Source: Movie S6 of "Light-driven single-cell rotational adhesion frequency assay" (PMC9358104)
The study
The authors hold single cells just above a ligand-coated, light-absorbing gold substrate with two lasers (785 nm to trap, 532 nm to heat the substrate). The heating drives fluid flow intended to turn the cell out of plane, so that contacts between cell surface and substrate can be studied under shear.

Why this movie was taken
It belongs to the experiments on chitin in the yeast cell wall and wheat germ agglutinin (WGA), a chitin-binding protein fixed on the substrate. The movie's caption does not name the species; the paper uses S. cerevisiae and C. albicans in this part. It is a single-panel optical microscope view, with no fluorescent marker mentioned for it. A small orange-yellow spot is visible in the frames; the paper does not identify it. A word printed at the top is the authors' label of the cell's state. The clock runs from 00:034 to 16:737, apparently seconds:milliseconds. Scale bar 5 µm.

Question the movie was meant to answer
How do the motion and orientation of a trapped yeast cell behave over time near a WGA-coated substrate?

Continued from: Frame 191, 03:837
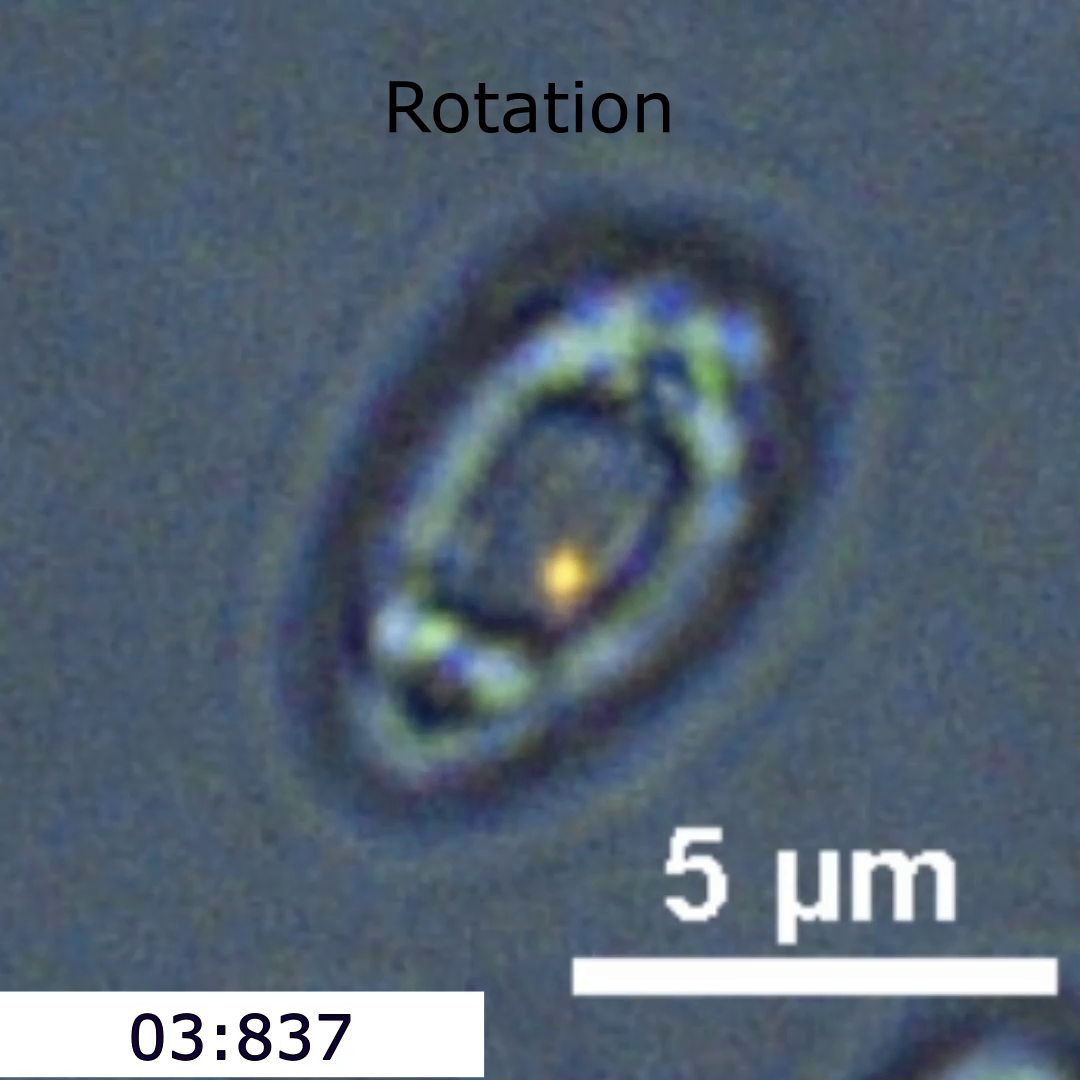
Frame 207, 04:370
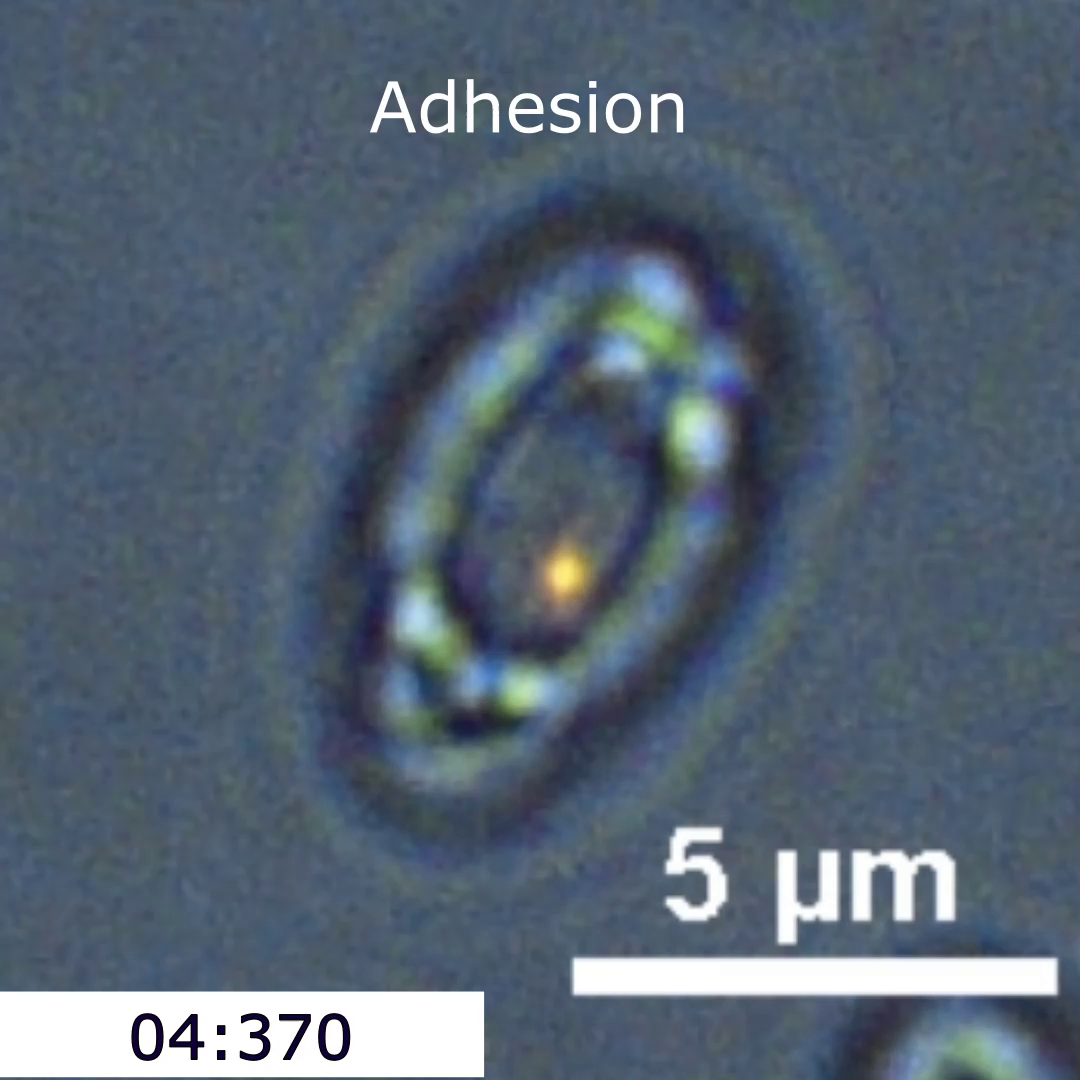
The cell's roll stops abruptly as the authors' label changes to adhesion: it turns through a further 110–120° until about 04:34, and the new face is then held as the label appears at 04:370. Going from full speed to a stop within about 0.1 s fits a sudden tether to the substrate. The likely link is a cluster of WGA–chitin bonds at one wall patch, each weak alone but together able to resist the flow.

The cell had shown this face on both earlier turns, at about 01:35 and 02:84, and each time swept past it within about 0.1 s without slowing. A trap-favoured orientation might have been expected to delay it there each time, so bonds that form only on some passes are the more natural reading, though bonds themselves are not visible.

The long axis meanwhile swings about 10–15° in the image plane, in the same direction as before. The vacuole looks narrower by 04:370 because the cell has turned to a new side. Orientation kept over the coming seconds would show whether the attachment is firm.

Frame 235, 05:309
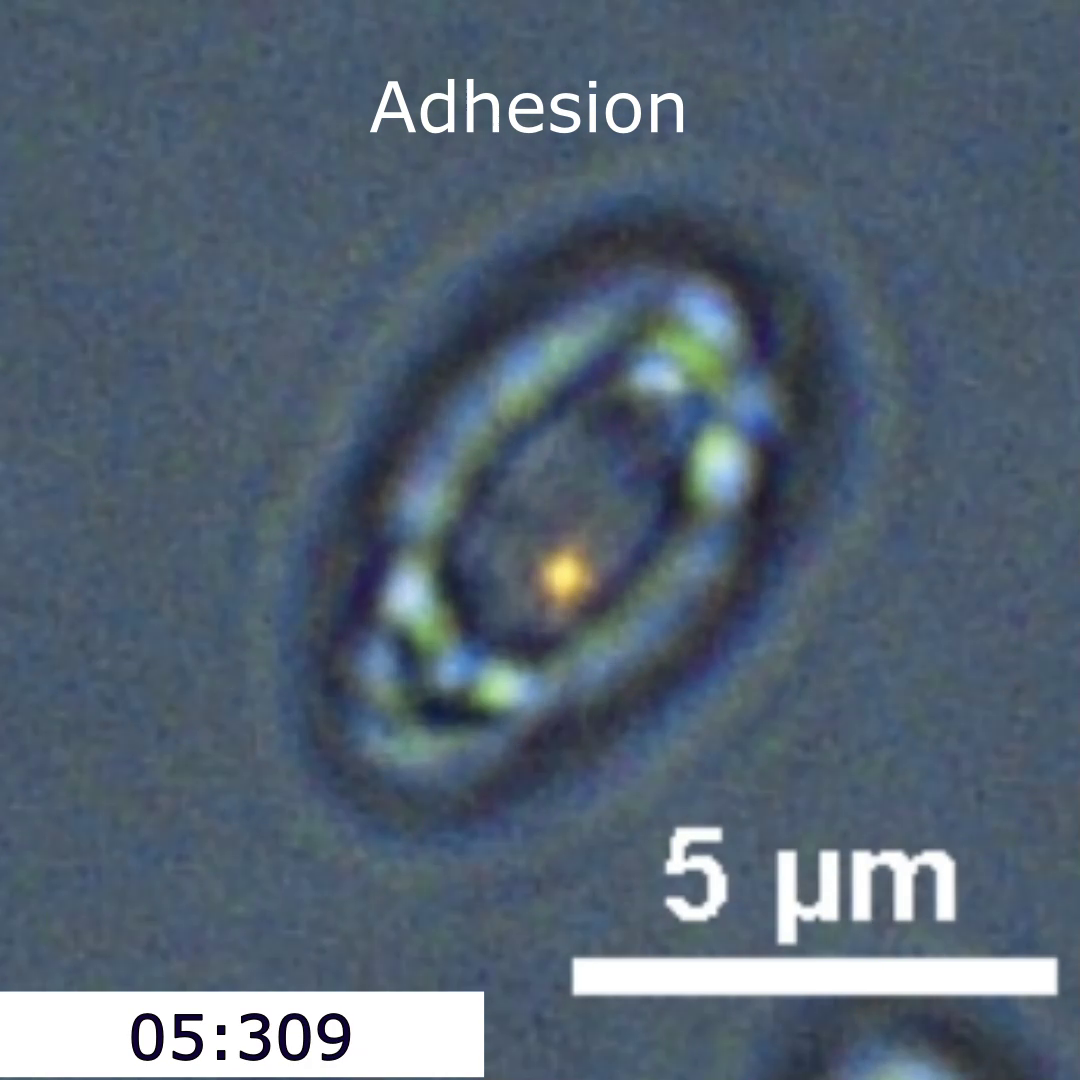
The cell is now held on one face: its roll, previously about two turns every 3 s, has stopped completely, although it can still pivot. The granules at both ends of the vacuole keep their mutual arrangement for nearly 1 s, so one strip of wall keeps facing the WGA. A cluster of chitin bonds could resist the flow there; weaker flow or a stable optical trap could hold the cell too, but the cell passed this same face twice earlier at full speed.

In the image plane, the long axis wavers by only a degree or two until about 04:839, then the cell turns roughly 10° by 05:309, opposite to its drift while rolling, with all granules moving as one rigid body. The pivot lies within about half a micrometre of the laser spot, so a small adhesive patch and the trap are equally plausible as its centre.

Steady granules here also show that thermal jostling inside the cell is slight over such times.

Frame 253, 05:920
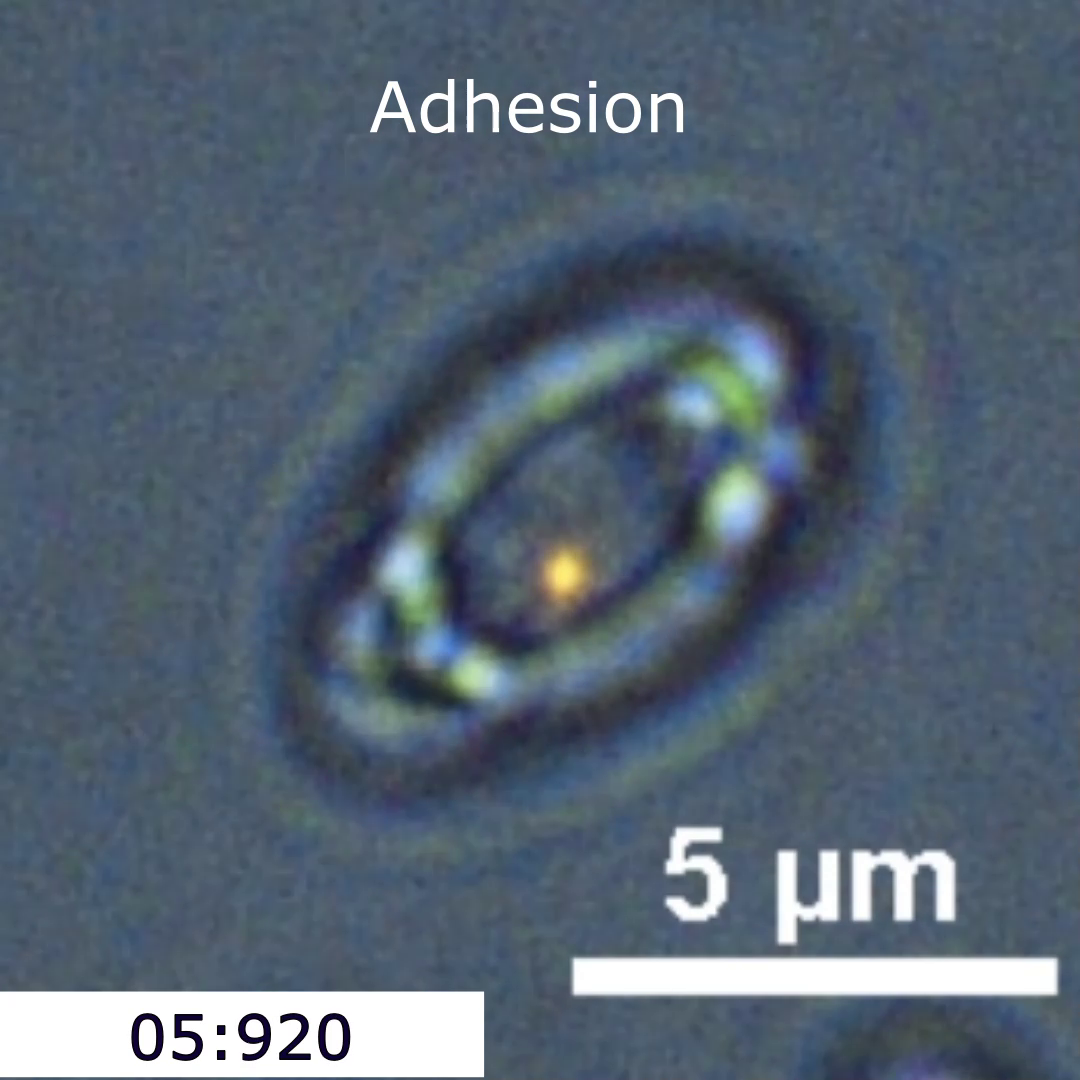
The cell is swivelling on one face: roll stays fully suppressed, yet in-plane turning continues. All the granules move as one rigid body, turning about 13° in 0.6 s while keeping their arrangement. The same strip of wall therefore still faces the WGA.

The in-plane turning is about as fast as before the "Adhesion" label, but in the opposite direction, so any chitin bonds resist it little. A small bonded patch would fit, since bonds close to the axis have little leverage against twisting, whereas a broad patch should brake it. A trapped, unbound cell in a stable orientation could also swivel, and the pivot, about half a micrometre from the laser spot, does not settle the matter.

The turning is fairly steady and one-way, which favours sustained torque from flow or the trap over Brownian motion. Its reversal when the roll stopped suggests that flow past a tethered cell twists it differently from a freely rolling one. "Adhesion" here means loss of out-of-plane turning, not complete arrest.

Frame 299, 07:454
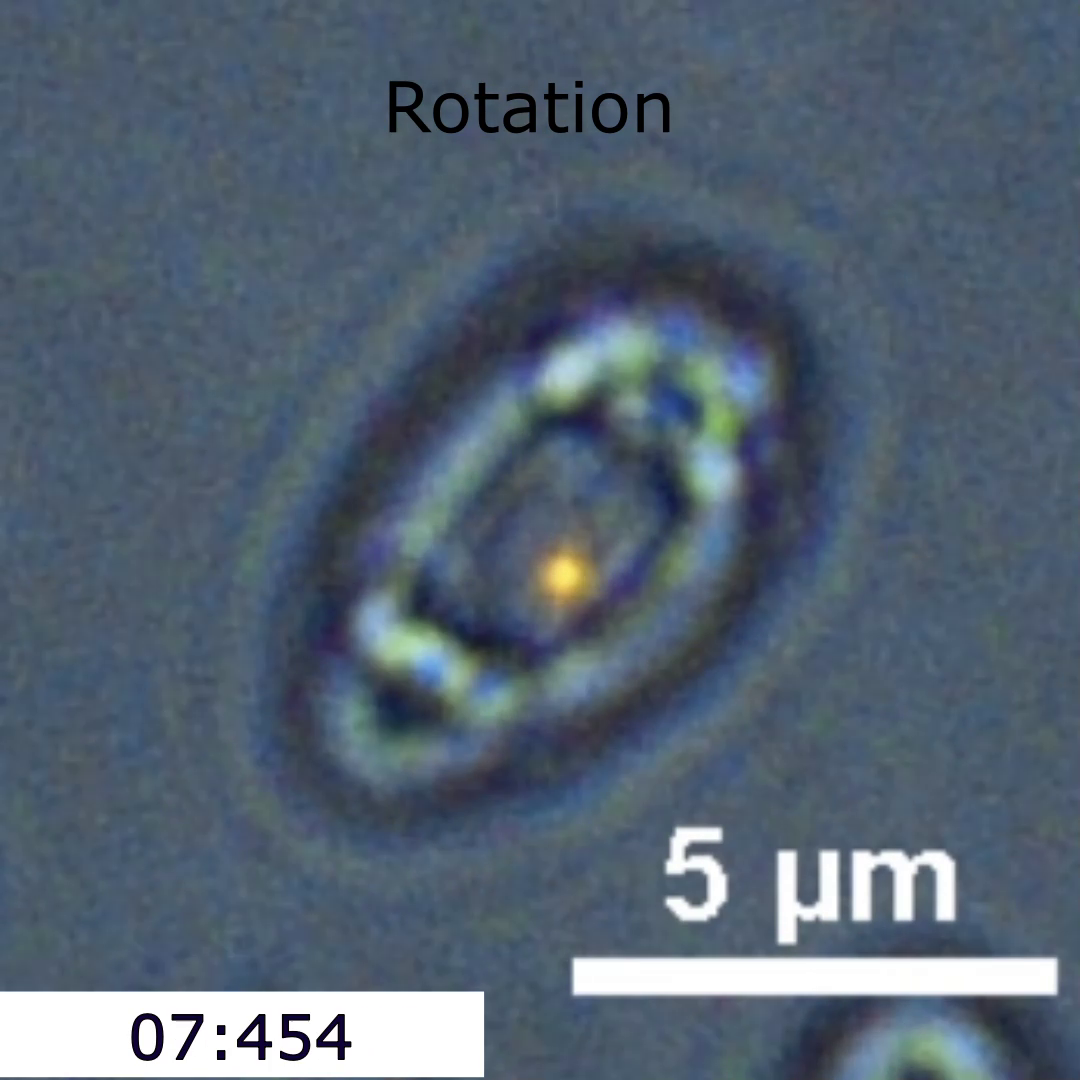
The cell breaks out of its held state and resumes rolling in the direction it had before. Until about 06:35 the granules keep their arrangement; roll restarts by about 06:4, some 0.1 s before the label returns to "Rotation" near 06:5. By 06:686 the large granule on one flank is no longer distinct, a bright one has appeared on the opposite flank, and fine features briefly lie over the vacuole. From release to 07:454 the cell turns through about 0.6 of a revolution, and its views retrace those of the turns before the hold in the same order.

The long axis also swings: about 6° one way while still held, then roughly 10–15° back once the cell rolls.

The labelled hold lasted about 2.1 s. If WGA–chitin bonds held the wall, they probably failed under shear, each rupture loading the remaining few until the patch let go. Roll returns at nearly its earlier rate, about 0.6 turn per second, so the driving flow had probably persisted throughout. That favours a reversible tether over a lapse in flow, although a temporary change in trapping is not excluded.

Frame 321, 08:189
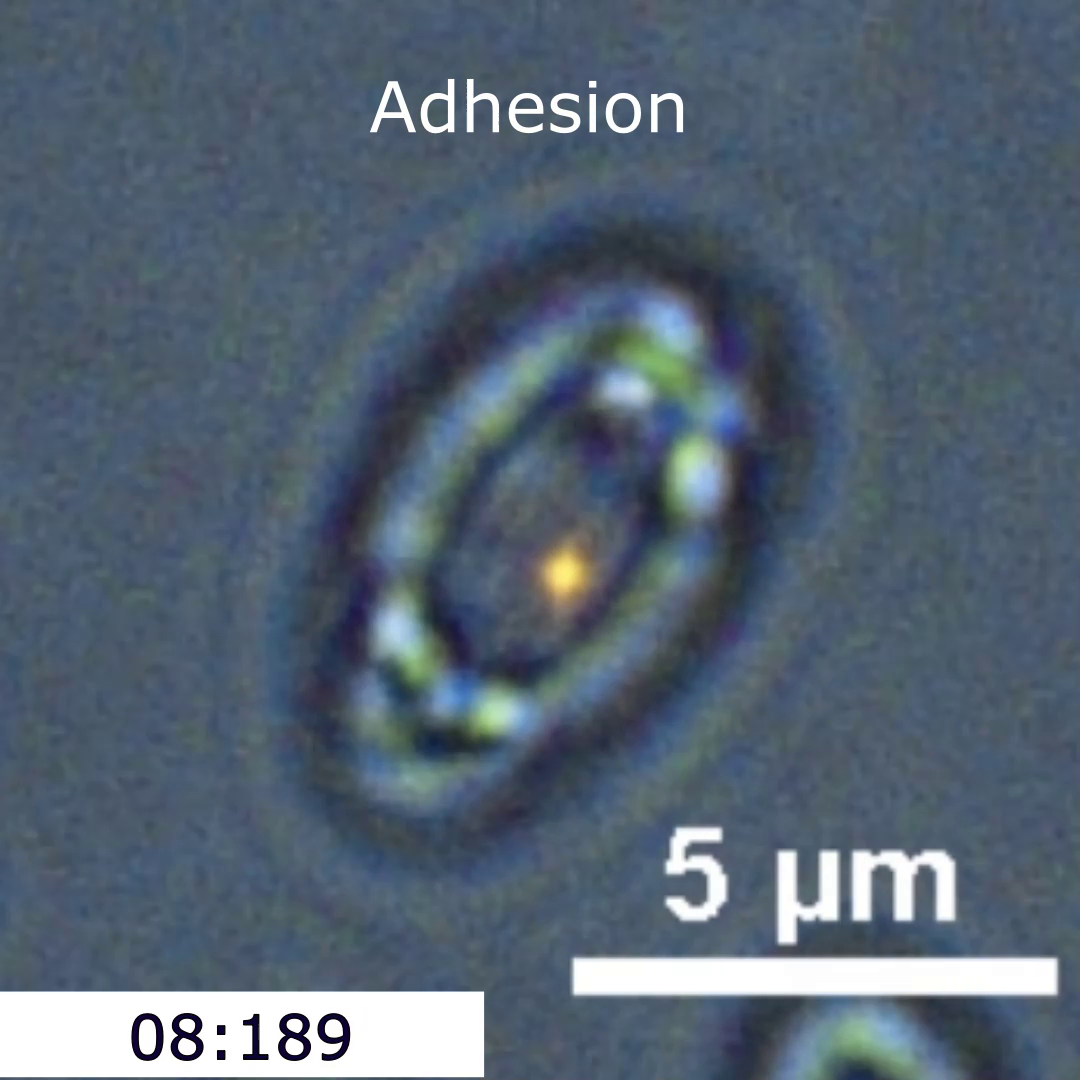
The cell settles into a second held state on the same face as the first, one full turn later. It is still rolling when the label changes to "Adhesion" near 07:65, and turns through about another 55° before stopping at about 07:92. The granules farther from the laser spot rearrange until then, when one sits tightly against the vacuole and the vacuole's profile is narrower. From then to 08:189 all granules keep their arrangement, in the same pattern as in the first hold, and the cell pivots only about 4–5° as a rigid body.

A likely sequence is that rolling brought a chitin-exposing patch back to the WGA and enough bonds formed there to stop the turn. The roll runs one way until it stops, with no visible rocking. In-plane pivoting again fits a small patch. Arrest twice on one face suggests locally exposed chitin; in other work WGA labels bud scars and bud necks most strongly [PMC5610272]. An orientation the trap favours would also recur, although the cell twice swept past this face freely before its first hold. About 0.25 s of steadiness is too brief to tell firm bonding from a pause.

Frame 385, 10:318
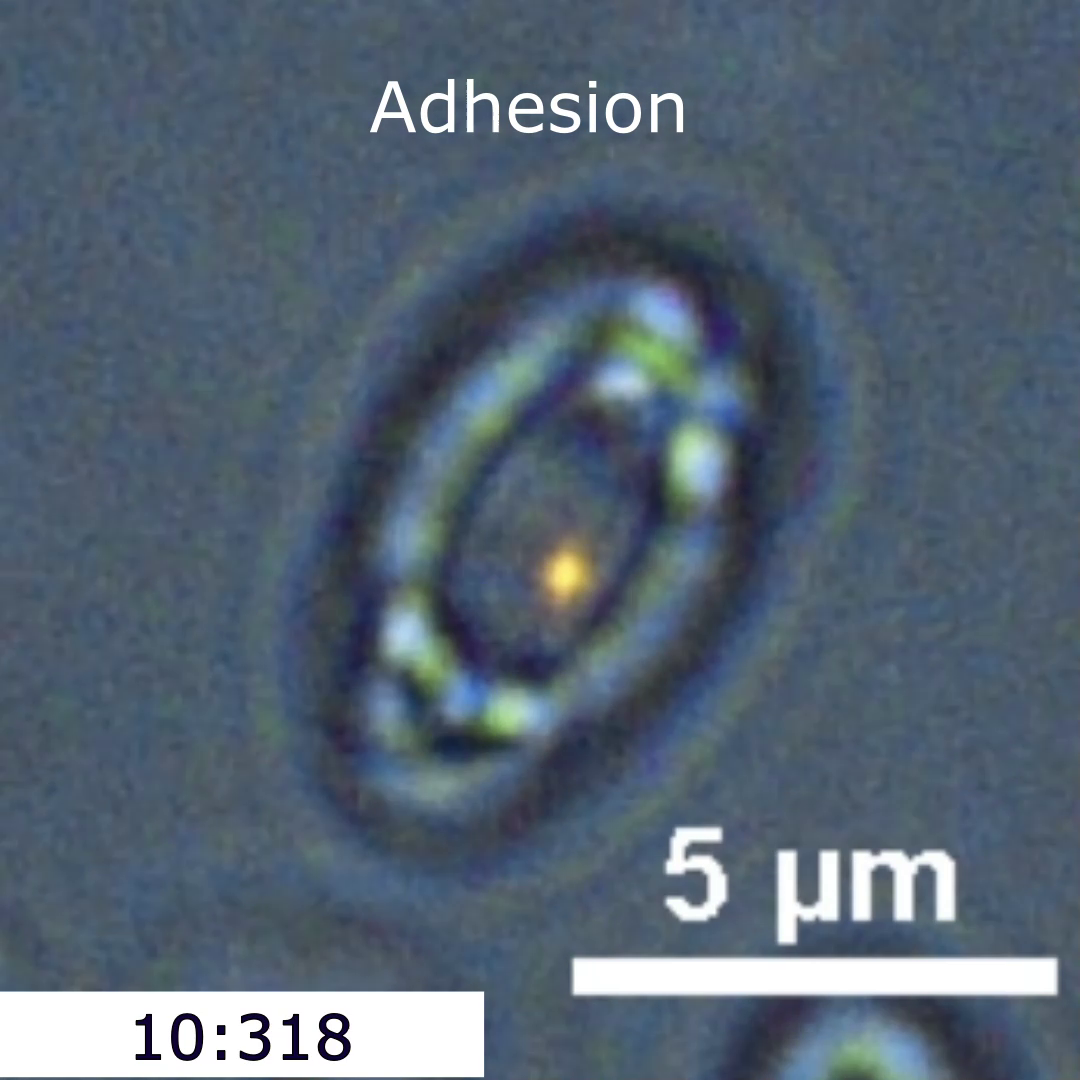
The cell is now firmly held: roll and tilt stay suppressed for the whole 2.1 s, and in-plane pivoting has almost stopped too. The granules at both ends of the vacuole keep their arrangement, so the same strip of wall probably faces the WGA throughout. The long axis only wavers by about 2° until roughly 09:630, then creeps some 3° by 10:318, far slower than the 12° in 0.6 s seen during the first hold.

My small-patch reading from the last note therefore looks too narrow. More chitin–lectin bonds, or bonds spread farther apart, would give leverage against twisting as well as rolling. WGA has several sugar-binding sites, so bonds could accumulate while the wall stays close. Weaker flow or a balanced optical torque could look the same, and the late creep may mean some bonds are slipping or exchanging.

Such steady granules further support reading the "Rotation" rearrangements mainly as cell reorientation, not internal jostling.

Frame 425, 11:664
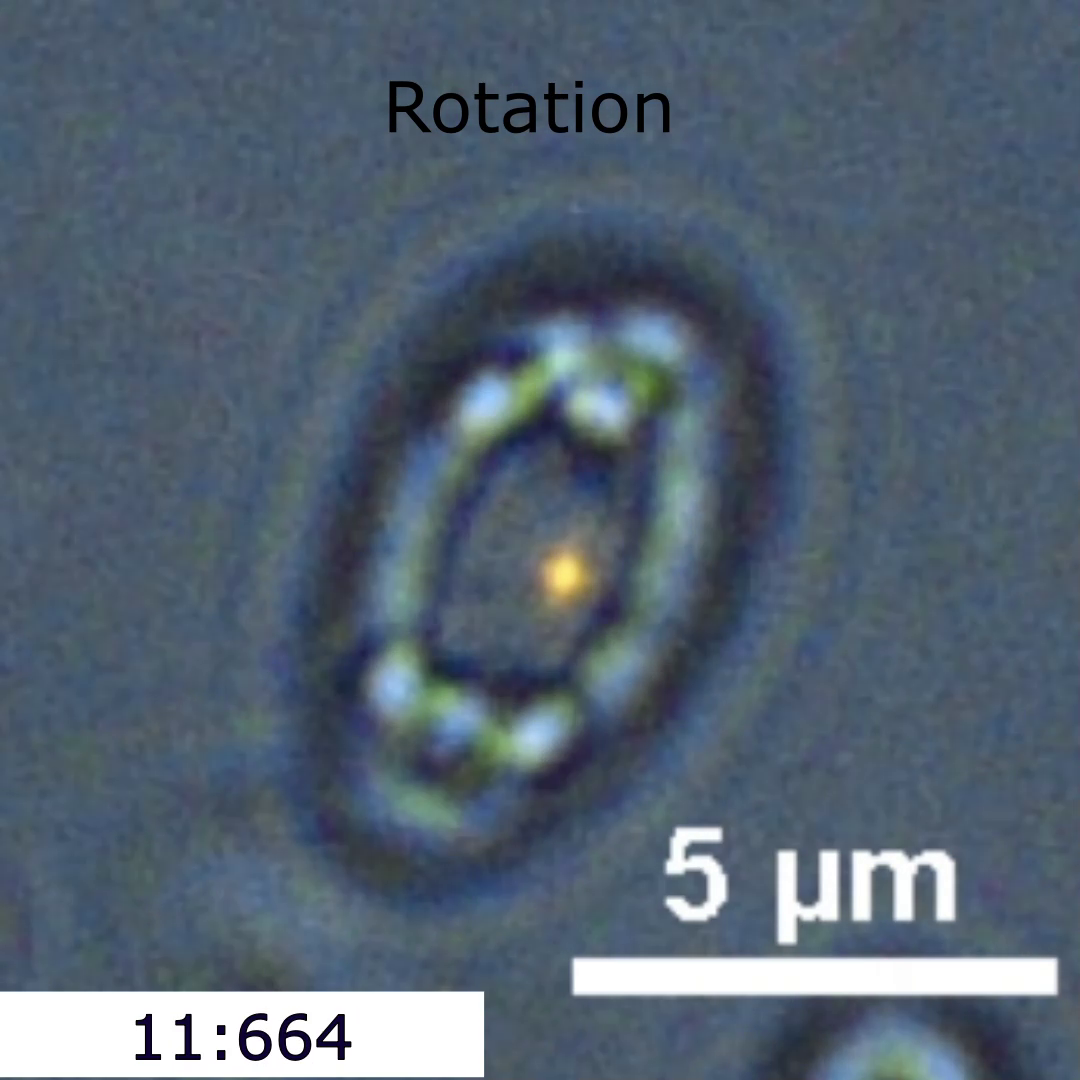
The cell breaks free a second time and rolls again. Its granules hold their arrangement with almost no pivoting until about 10:86, then rearrange by 10:991 as the label returns to "Rotation". This abrupt release fits a WGA–chitin bond cluster failing cooperatively, although a shift in flow or trapping could also start it. The earlier creep did not visibly continue, so it need not have been bonds failing progressively.

By 11:225 the large flank granule is no longer distinct. Another brightens and moves toward the opposite flank, while faint material crosses the vacuole's face before clearing by 11:664. From release the cell turns through about half a revolution at close to its earlier rate, and its views follow those after the first release in the same order, so it leaves the same held face in the same roll direction. The long axis hardly swings, by no more than about 4°, so almost all the motion is out of plane.

This labelled hold lasted about 3.2 s, longer than the first, but two holds cannot establish a bond lifetime.

